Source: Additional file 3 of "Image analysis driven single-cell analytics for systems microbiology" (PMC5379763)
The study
The authors present BaSCA, an automated image-analysis pipeline that outlines individual bacteria in time-lapse movies, tracks cells and colonies from frame to frame, builds lineage trees and measures properties such as cell length and division time. They test it on several image sets.

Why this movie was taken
It is one of two Salmonella enterica serotype Typhimurium time-lapse movies used as input to test the pipeline, and the more complex of the two. It is the raw recording, without computed outlines or colours. Imaging is phase-contrast optical microscopy in a single field of view; there is no fluorescent marker. The original has 101 frames, one every 5 min (about 500 min in all), at 1360x1024 pixels. No clock or scale bar is visible in the frames supplied. For size, the authors cite literature values for this species of 0.7-1.5 µm wide and 2-5 µm long. Strain, medium and temperature are not given in this paper, and no treatment is mentioned.

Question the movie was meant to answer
How do the number, size and arrangement of the bacteria in this field change over time, and can individual cells be told apart throughout?

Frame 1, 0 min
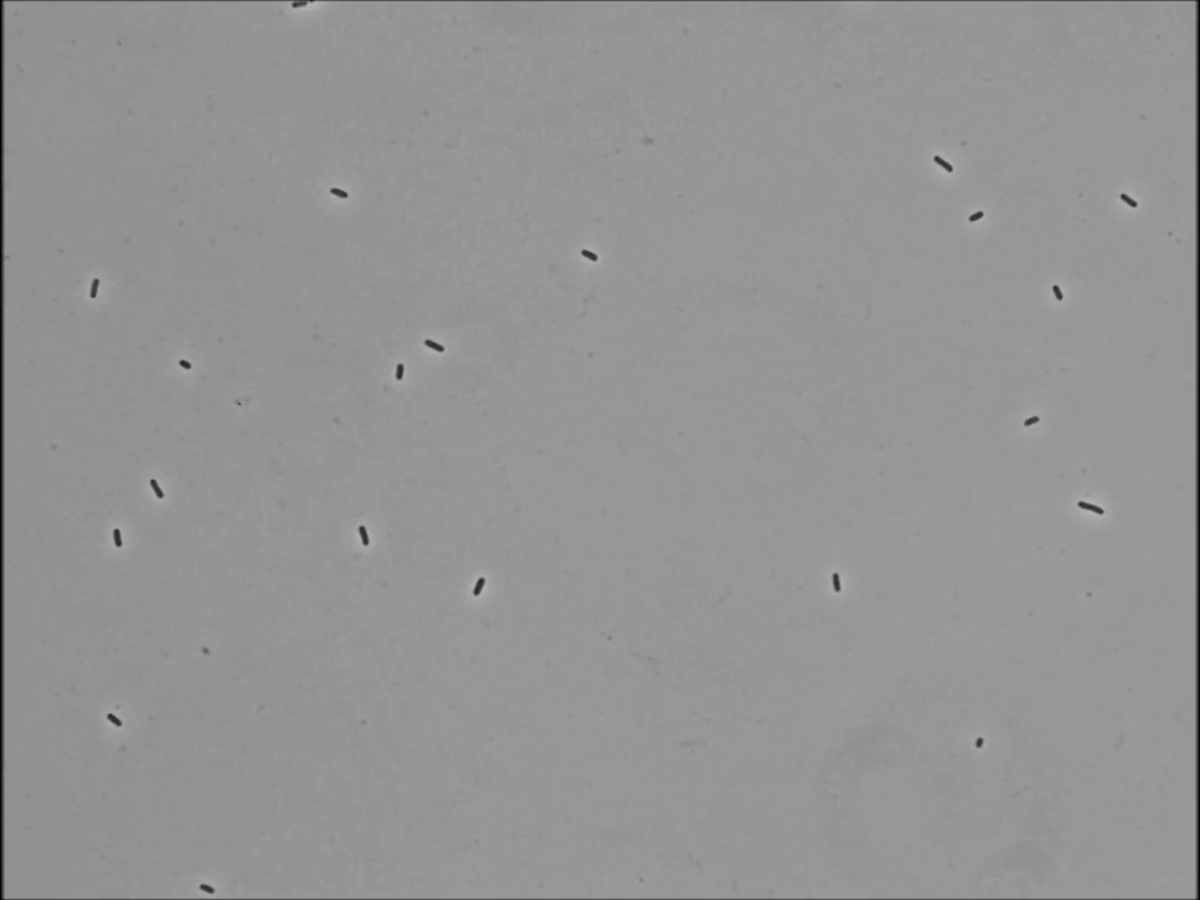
Each dark rod is a single Salmonella Typhimurium cell, a Gram-negative bacterium whose dense cytoplasm retards light more than its surroundings and so supplies the phase contrast. In rods of this kind, the MreB-guided machinery inserts new peptidoglycan along the side wall, so a cell lengthens at nearly constant width. Once the chromosome has been copied and segregated, an FtsZ ring builds a septum at mid-cell and two half-length daughters separate. On a surface, daughters tend to stay beside each other, so each founder can seed a clonal microcolony. The recording tests how fast these lineages grow, and whether individuals stay distinguishable as colonies crowd and perhaps merge.

At the start, about 20 founders lie scattered, nearly all isolated, with no colonies yet. They share a similar width but vary in length, as expected of an unsynchronised population at different cell-cycle stages. The longest, toward the right side, seems slightly pinched near its middle and is probably close to division; the shortest, almost dot-like body at lower right could be a very small cell, a tilted one or a non-growing one. A few founders sit only a few cell lengths apart, so their colonies would probably meet first. One frame cannot show whether the cells are growing or still in lag.

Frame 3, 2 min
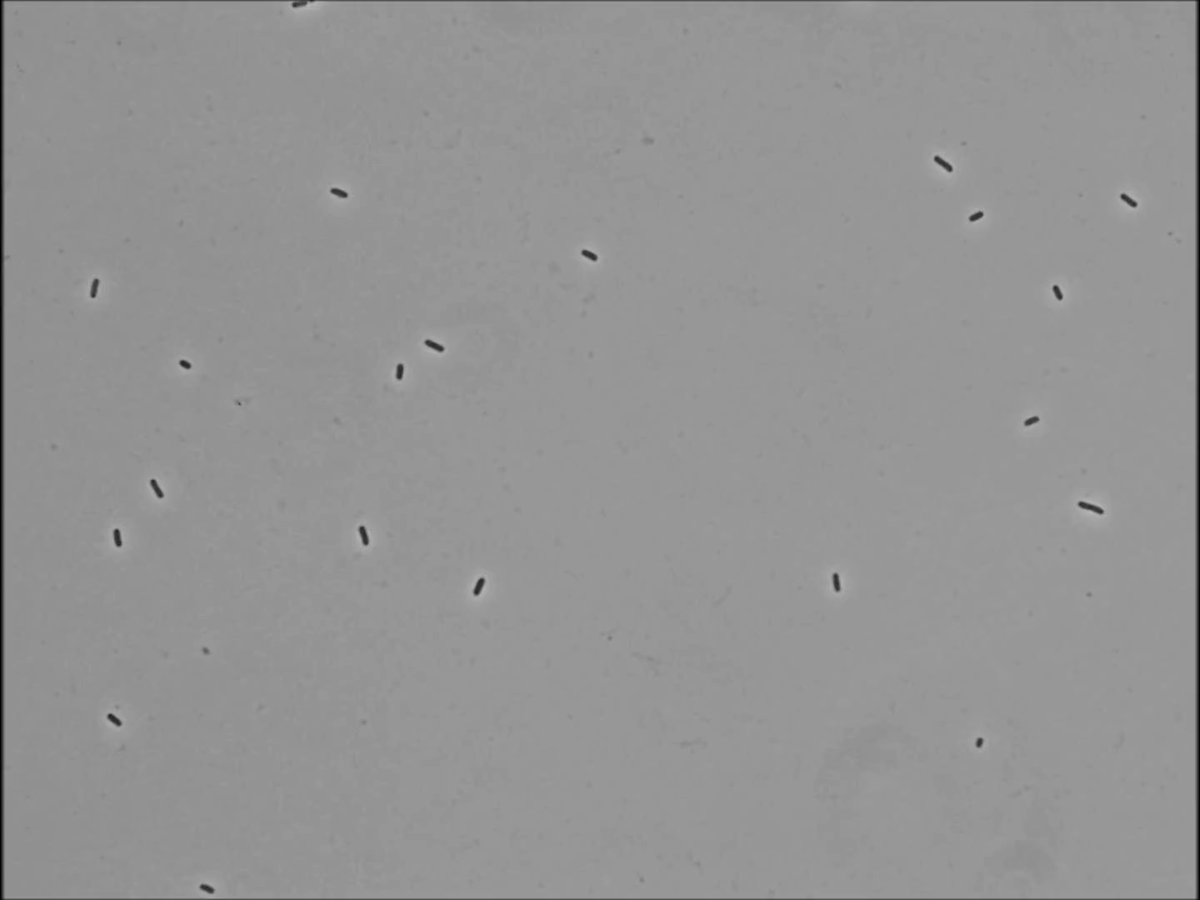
The founders give no information about growth, division or movement over this interval, because the image repeats the first exposure: the original was recorded every 5 min, and each rod keeps exactly the same length, angle and place. The long, possibly pinched cell at the right is still joined, but it would have to be.

Nothing here therefore shows that the cells are in lag, or that they are held still. Even a genuine 2-min gap would reveal little, since a fast-growing Salmonella, doubling in roughly 20-30 min in rich medium, would lengthen by only about 5-7%, around the limit of what can be resolved on cells this small. Salmonella is normally flagellated, so a separate exposure is needed to tell whether these cells are swimming or held against a surface, the condition that would keep daughters beside their founder and make lineages traceable.

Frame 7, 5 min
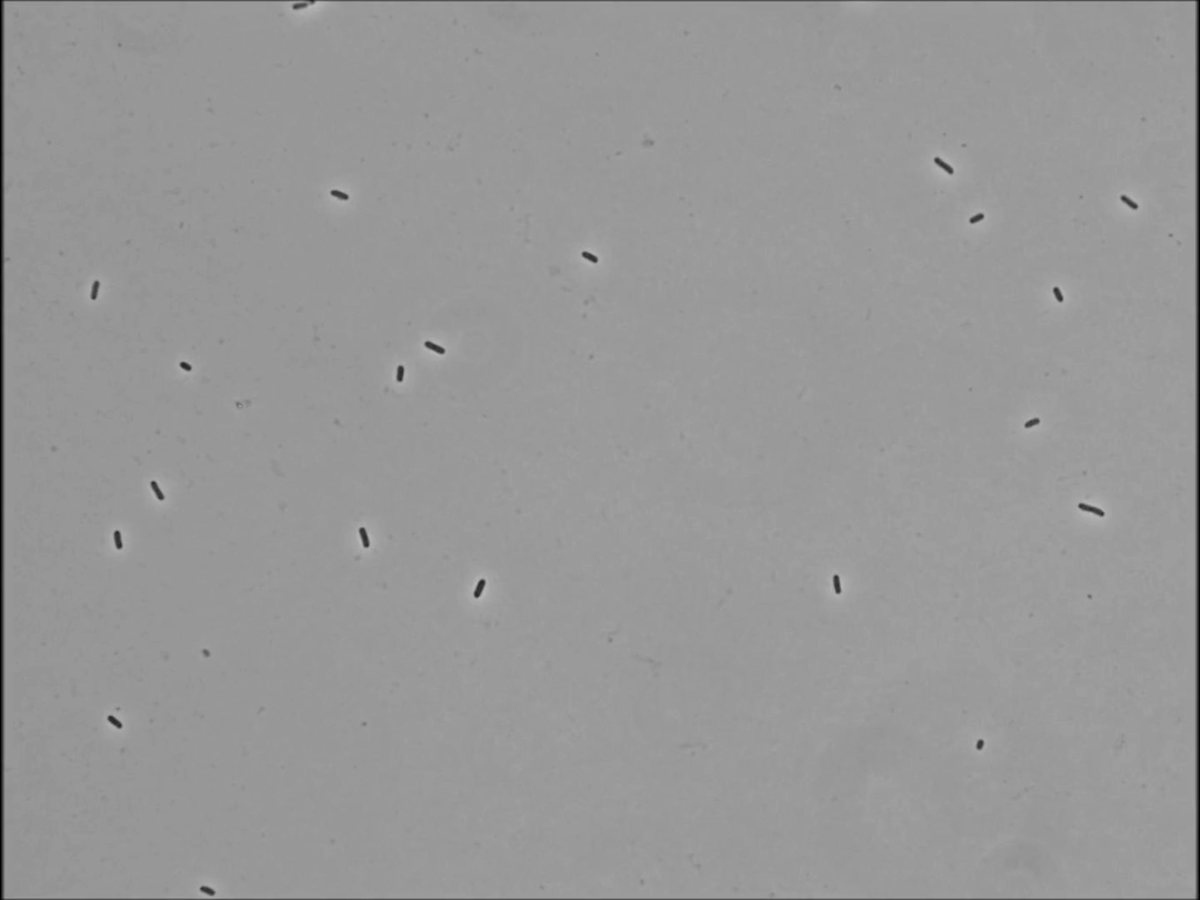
The founders are still not clearly elongating or dividing, and this is the first interval that can show it, because the image is a separate exposure taken 5 min after the first. A cell doubling every 20-30 min would now be about 12-19% longer. The rods are longer by about 3% on average, close to measurement error, and the long, possibly pinched cell at the right is still joined.

This favours slow growth or lag over full-speed growth. In other studies, Salmonella moved to fresh medium first rebuilds ribosomes and metabolic enzymes before resuming wall synthesis and division; that is probably happening here, though the cells' prior state is unknown. Each rod keeps its angle and its distance from its neighbours, the first evidence that these cells are held in place rather than swimming.

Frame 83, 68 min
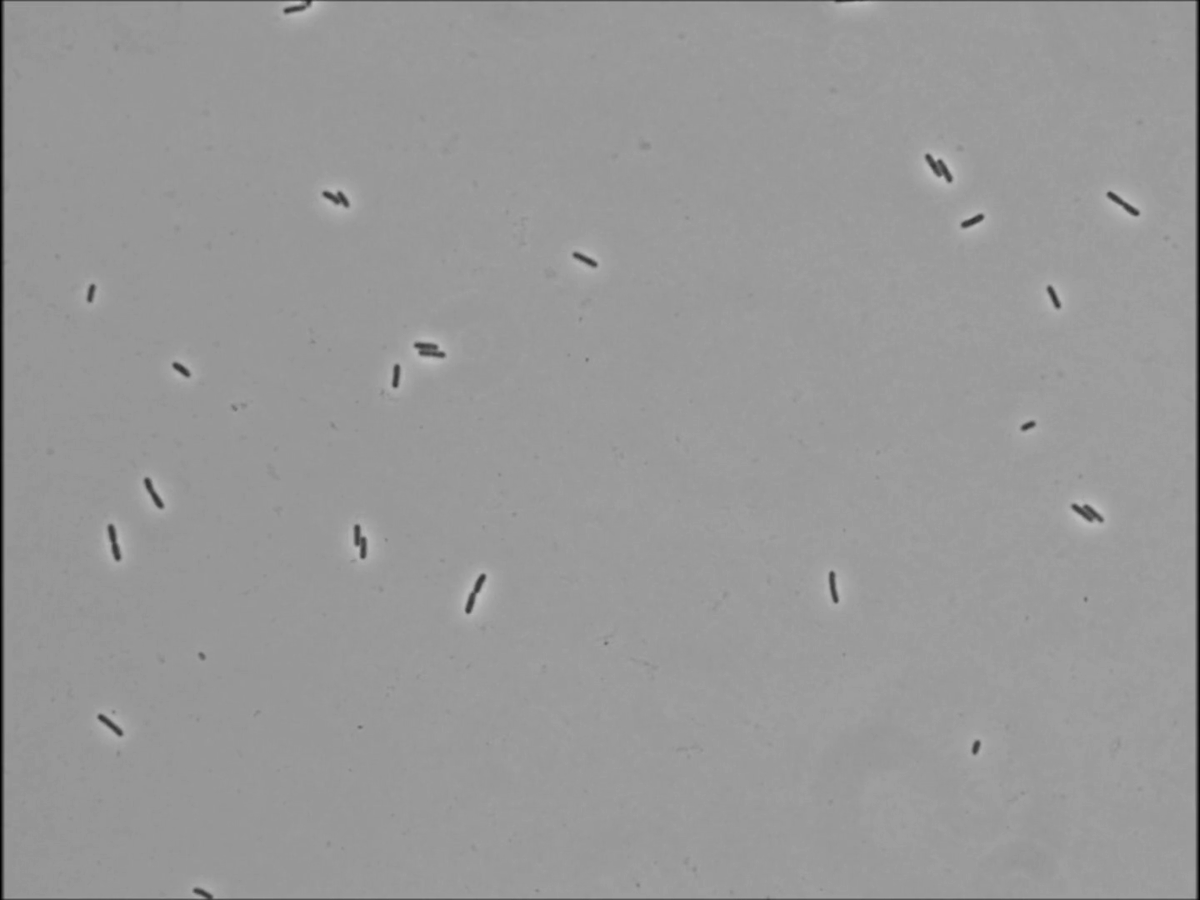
Most founders have resumed growth and the first generation of divisions is under way. Growth accelerates from a slow start instead of switching on suddenly: one rod below mid-field, slightly left of centre, lengthens by nearly a third in the first 25 min, then by another three-quarters by 65 min, and now carries a clear mid-cell constriction, where FtsZ-guided septum synthesis is probably closing the envelope. That supports the earlier reading of slow growth or lag. Five founders, including the long pinched cell at the right, have become two-cell microcolonies.

The sisters do not stay end to end: they bend at the junction by about 45-55 min, then slide past each other to lie side by side. In E. coli microcolonies, continued elongation of surface-confined sisters with uneven adhesion drives a similar rearrangement, and that is probably the cause here.

Recovery is uneven. The stubby cell at left has lengthened by about 60%, whereas the rod at the far left and a short one at the right show no measurable growth, so they may be in longer lag, dormant or dead. Sisters remain distinguishable, although they now touch along their flanks.

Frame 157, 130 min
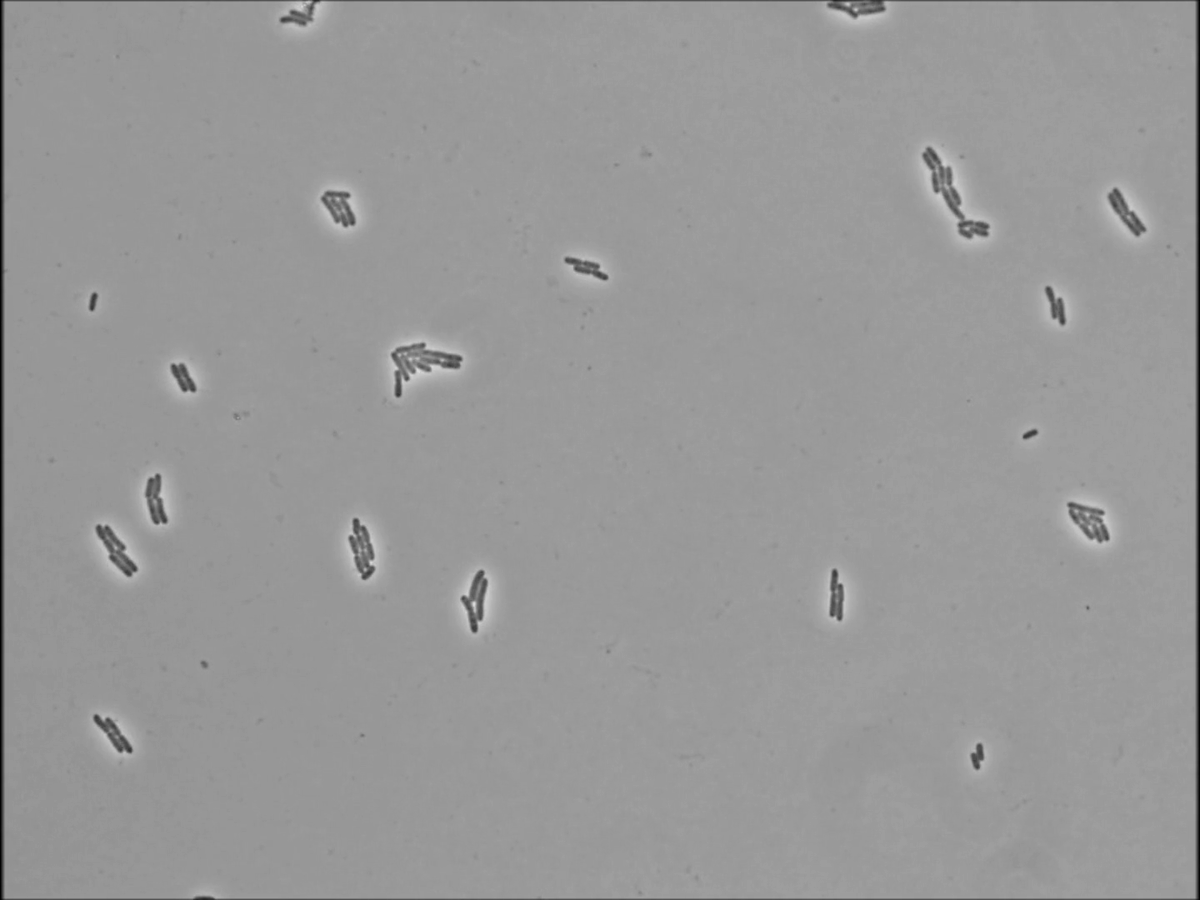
The population has entered sustained growth. Cell number roughly triples over the interval, equivalent to a doubling time of about 40 min. The rod below mid-field, left of centre, splits by 78 min; its daughters elongate side by side and are dividing again by 120-130 min, so one cycle takes about 45-50 min.

Second divisions often leave two parallel files of two cells. As these elongate, some arrays splay or buckle, probably because wall growth pushes cells against neighbours and surface drag. By 109 min, the lone rod beside the pair left of centre meets that pair; by 130 min both lineages form one branched cluster. Two neighbouring families at upper right also now touch, so a cluster no longer guarantees a single founder.

The short lower-right cell elongates and divides, so it was viable and late. The far-left rod and short right-hand rod still barely grow. Most individuals remain separable, though their contact borders are narrowing.

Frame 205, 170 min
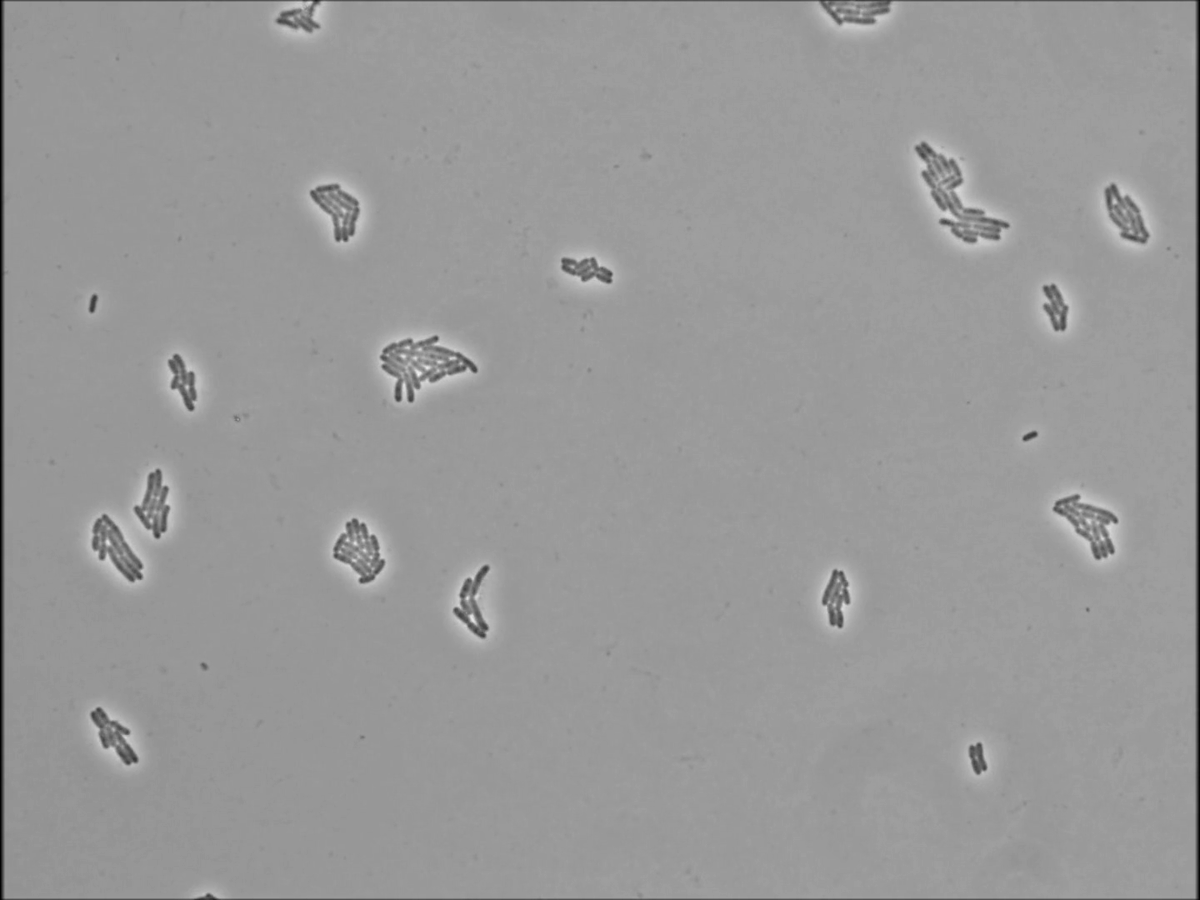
Sustained growth continues through roughly another doubling in 40-45 min, and the microcolonies are changing from files into two-dimensional sheets. The family immediately left of the one whose cycle was timed at 130 min goes from about 8 cells in narrow files to about 14-16 in a rounded patch, still one layer thick. Each division adds a flexible joint, and daughters pushed by neighbours probably slip sideways there.

The four-cell family above the centre lengthens as nearly straight files until about 150 min, then kinks and buckles into shorter, zigzagging cells as it divides. The timed family itself stays compact to about 160-165 min, then opens by the next image at 170 min, probably because separating septa release compressive stress.

The mixed-founder cluster left of centre fills its branches into a dense wedge, so ancestry there now depends on tracking. The two leftmost neighbouring families approach but remain apart. The late lower-right sisters align and lengthen without clearly dividing, while the two persistently short rods remain unchanged beside proliferating cells, favouring dormancy or death over a general nutrient limit.

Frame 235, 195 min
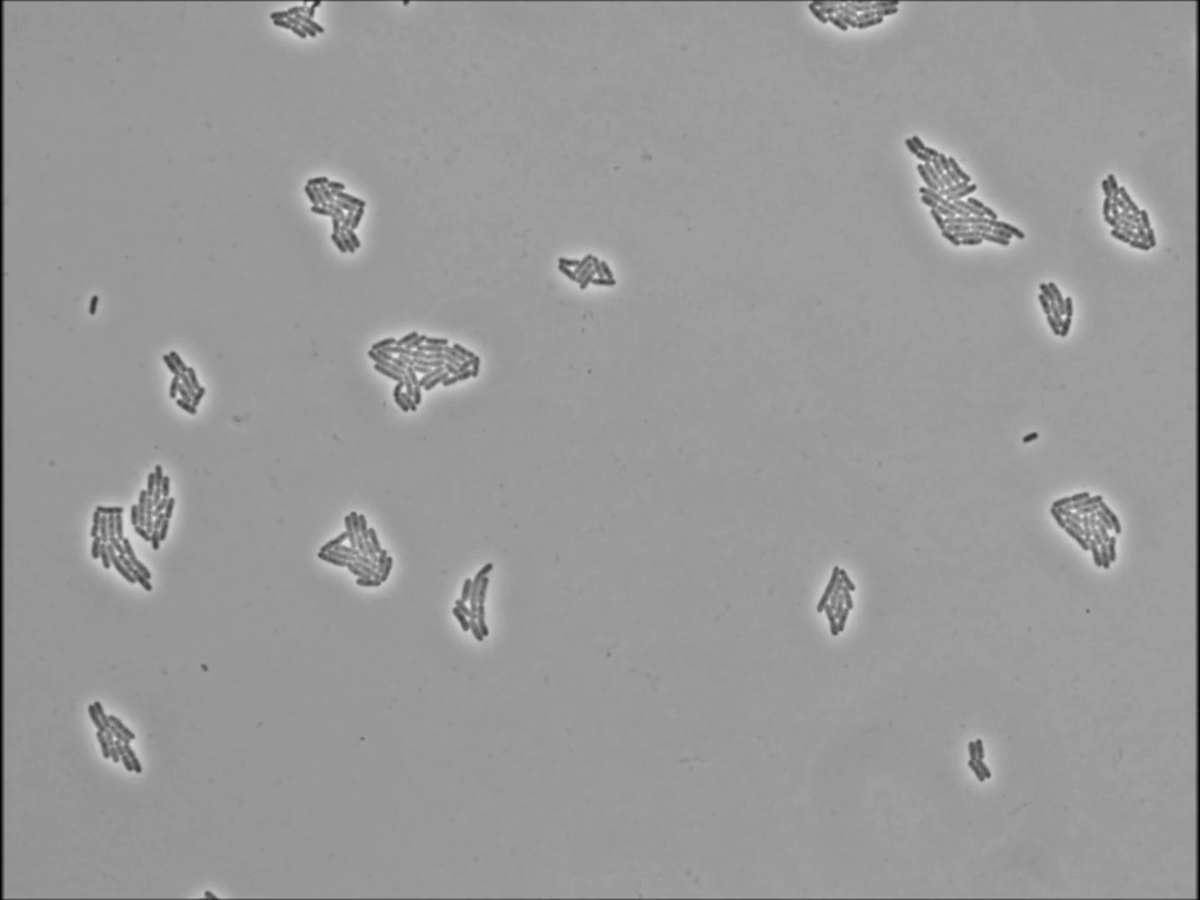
The microcolonies keep growing as single-layer sheets, and much of the change is now mechanical. The family that had splayed open at 170 min folds shut into adjoining files by the next image at 175 min. Such a jump outpaces elongation, so stored bending stress or attraction between cell flanks probably drove it.

Two cells projecting below the mixed-founder cluster lengthen in parallel, bow together by 190 min, then kink into about four shorter cells by 195 min as new division joints yield. In the rounded patch left of the refolded family, an edge cell swings outward and leaves a triangular gap, so growth does not always pack cells tightly.

The two upper-right families fill the notch between them and now read as one colony, while the leftmost pair is still separated by a thin gap. The late lower-right sisters have divided into four kinked cells, confirming active cycling. The two short rods remain inert.

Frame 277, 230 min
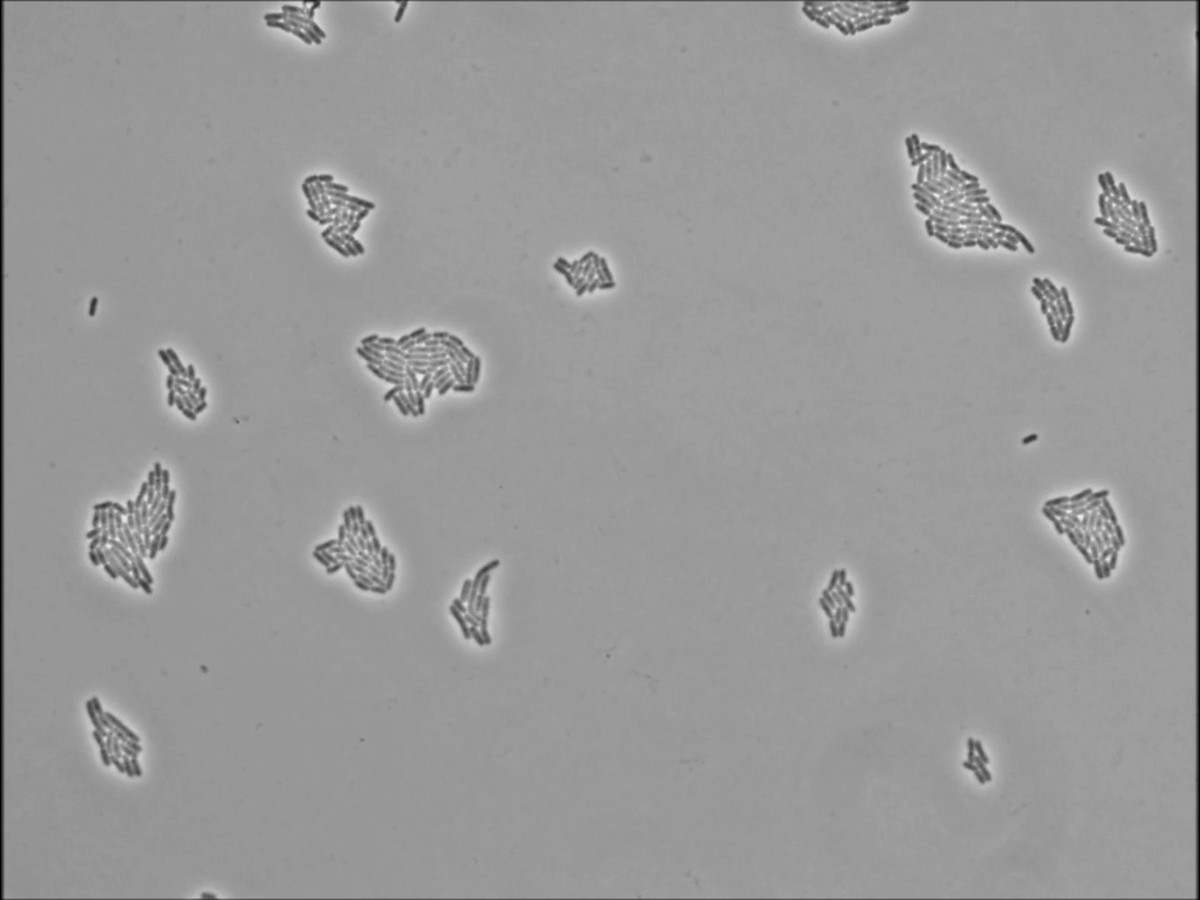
The whole population brakes almost to a halt partway through this interval. Families still enlarge by about a fifth between 195 and 205 min, a doubling in roughly 40 min, but gain only about 5-14% over the next 25 min, and almost nothing around 210-225 min. The late four-cell family stalls together with colonies ten times larger, so crowding cannot explain it. The onset, within about 5-10 min and everywhere at once, points to a sudden shared disturbance such as cooling or light stress more than to gradual nutrient depletion; an uneven recording interval could look similar.

Division continues through the stall, and many cells become shorter, as expected when septation outlasts elongation. The small family right of centre keeps long, straight edges until 215 min, then breaks into shorter, staggered cells by 220 min, again suggesting that fresh septa act as hinges. Such a jump while growth is nearly stopped is more probably stored stress being released than new pushing.

The two leftmost families make contact around 205-210 min and share a packed seam by 230 min, so this cluster now also has two founders. The triangular gap in the patch beside the crescent-shaped family closes by about 220 min. The two short rods remain inert.

